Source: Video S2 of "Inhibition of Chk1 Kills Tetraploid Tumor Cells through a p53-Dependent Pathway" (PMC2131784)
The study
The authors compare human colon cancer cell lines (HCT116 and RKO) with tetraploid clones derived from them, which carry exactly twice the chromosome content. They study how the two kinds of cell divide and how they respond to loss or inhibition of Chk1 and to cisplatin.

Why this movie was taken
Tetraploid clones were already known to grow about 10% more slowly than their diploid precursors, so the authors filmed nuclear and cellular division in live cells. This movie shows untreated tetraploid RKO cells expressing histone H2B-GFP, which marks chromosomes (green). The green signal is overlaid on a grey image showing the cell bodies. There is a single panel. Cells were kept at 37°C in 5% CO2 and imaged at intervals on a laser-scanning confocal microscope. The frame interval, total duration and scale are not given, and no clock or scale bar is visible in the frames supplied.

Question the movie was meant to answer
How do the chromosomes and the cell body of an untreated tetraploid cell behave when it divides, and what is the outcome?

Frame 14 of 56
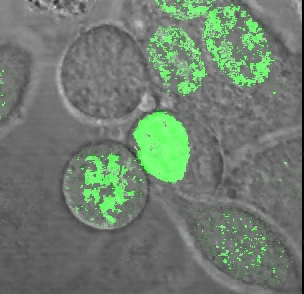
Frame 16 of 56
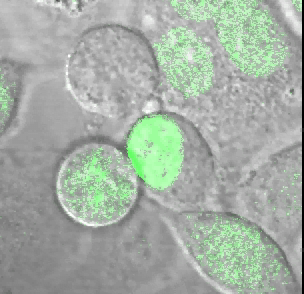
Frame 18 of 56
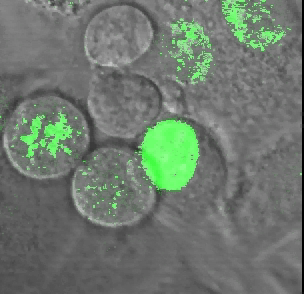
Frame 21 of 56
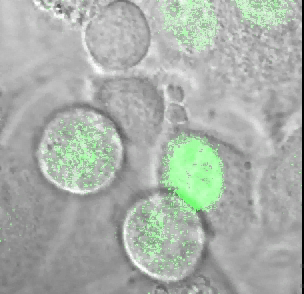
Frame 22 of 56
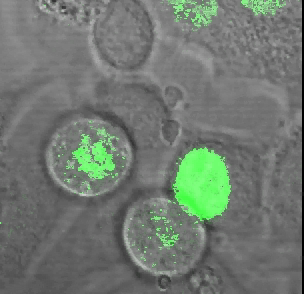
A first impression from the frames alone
One tetraploid cell stays in a prometaphase-like state for about 30 frames while two touching cells round and divide in about five. The cell is a full circle with coarse, branching or separated H2B clumps in every dark-display frame from 14 to 43, and no smooth nuclear border returns. Two neighbours in the same field round and split within a few frames, so temperature, medium or a general imaging failure cannot alone explain the delay. A spindle checkpoint kept on by unattached kinetochores, extra centrosomes or cell-specific damage is an inference. The background describes only slower growth, and long arrest in a subset of cells would be one way to produce it.

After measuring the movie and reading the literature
One tetraploid cell stalls long in mitosis
In this movie one tetraploid cancer cell stays rounded, with condensed chromosomes whenever they can be read, for about thirty frames and then fails to divide, while two neighbours divide within four to seven frames; the authors' captions and duration plot already report arrests and failed divisions of this kind.

The cause of the stall cannot be tested here: there is no kinetochore, tubulin or centrosome marker, no z-stack and no diploid movie. What can be tested is the stall itself, and it holds for one of the three cells followed from rounding.

That H2B-labelled cell rounds by about frame 13 and keeps a nearly constant radius (41.8 ± 0.5 px) in all 31 frames from 14 to 44. In the 12 darker frames its chromatin is a coarse, irregular, sometimes split clump; no interphase nucleus reappears. At 45-47 it elongates and blebs, then rounds as a single cell with a broad chromatin mass. Meanwhile an unlabelled neighbour goes from round (14) to two cells (18), and a faint neighbour rounds at 18 and is split by 25-26.

Three results go against a simple reading. Visible clumping tracks display brightness (rho -0.89), so in bright frames, notably 36-41, condensation is inferred from the outline. Between 17 and 18, position favours a swap of the two round cells, and the field did not jump. The bright-to-faint H2B ratio at equal display level, 4.18 before and 4.04 after, supports the first reader's assignment; a swap would still leave at least 27 frames of arrest. Finally, the stalled cell is the more strongly labelled one, so cell-specific damage is not excluded.

One of five other movies opened, the only other untreated one, repeats the pattern. In Video S1 a cell rounds at 52 and is still round at the last frame, 82, while a neighbour rounds at 63-64 and is two cells by 67. That cell has a plate-like mass, so it resembles metaphase arrest.

Checkpoint arrest followed by aborted division remains the best explanation. Support is indirect and from HCT116: more checkpoint-positive metaphases in tetraploids, 37.2% versus 10.5%, and arrest in spindle poisons.

The event is not new. The caption of this movie describes an aborted division giving one daughter cell, and S1's names a cell arrested in metaphase. Fig. 2D plots mitotic length with a small tail beyond 160 minutes in control tetraploid cells and almost none in diploids. The link to 10% slower growth is weak: about nine in ten control tetraploid mitoses finish within 80 minutes, and the paper finds no difference in the rate of mitotic events in HCT116. Later work reports modest lengthening in some tetraploid clones and none in others without drugs. What is left is a within-field comparison the caption omits. Interest is low.

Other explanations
1) Cell-specific damage (light, or H2B-GFP load), about 15%. For: in this movie label brightness and outcome are confounded, since the brighter cell stalls and the unlabelled and faint cells divide. Against: a much brighter neighbour stayed in normal-looking interphase until it left the field; in S1 the stalled and dividing cells have similar-looking label by eye; the paper reports aberrant mitoses in 10-15% of tetraploid versus under 3% of diploid cells. No unexposed control can be tested. 2) A completed but tilted plate, so metaphase rather than prometaphase arrest, about 10%: a single plane cannot exclude it, and the S1 cell shows a plate. 3) Identity swap at 17-18, about 10%. For: position, and no field jump. Against: H2B ratio 4.18 before and 4.04 after at equal display level, and the spindle-shaped cell leaving its place. It would shorten the arrest to at least 27 frames, not remove it. 4) Clumps as display artefact: true for frame-to-frame changes (rho -0.89) but not for the arrest, since the outline is independent of green; under 5%. 5) Multipolar spindle or extra centrosomes upstream: cannot tell; branched and two-part clumps (23, 34) are compatible. These are not all exclusive, so the figures do not sum to 100%.

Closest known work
Nearest: PMC2131784 (source, opened): same cell type and class of event, duration distribution plotted, this movie captioned as an aborted division; left over is only the timing of this cell against its neighbours. PMC4808040 (opened, passages): tetraploid HCT116 control mitosis averages 45.8 min, shortened to 32.8 min by MPS1 depletion; no arrested subset in the passages read. PMC7877541 (opened, passages): small tetraploid DLD-1 clones take 59.8 and 47.2 min versus 41.1 min, a population shift in metaphase rather than a rare long arrest. PMC10257419 (opened, passages): untreated tetraploid and diploid HAP1 similar (30 and 34 min); very long tetraploid mitoses appear with CENP-E inhibitor or paclitaxel. PMC3208627 (opened, passages): multipolar mitosis in 29% of binucleated HCT116; no timing of a stalled subset in the passages read. PMC13267767 (opened by keyword, no match; otherwise abstract only).

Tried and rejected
Automatic Hough tracking lost the cell; its numbers are not used. Bright-nucleus centroid tracking picked other nuclei in several frames and was not used. Whole-frame registration gave correlations of 0.06-0.41 and an unreliable 42 by 46 px shift at 17-18; the debris match gives only 2 and 6 px. First brightness ratios were repeated with a smaller disc. Converting frames to minutes was rejected because the interval is not given. Chromosome arrangement in bright-display frames was not read.

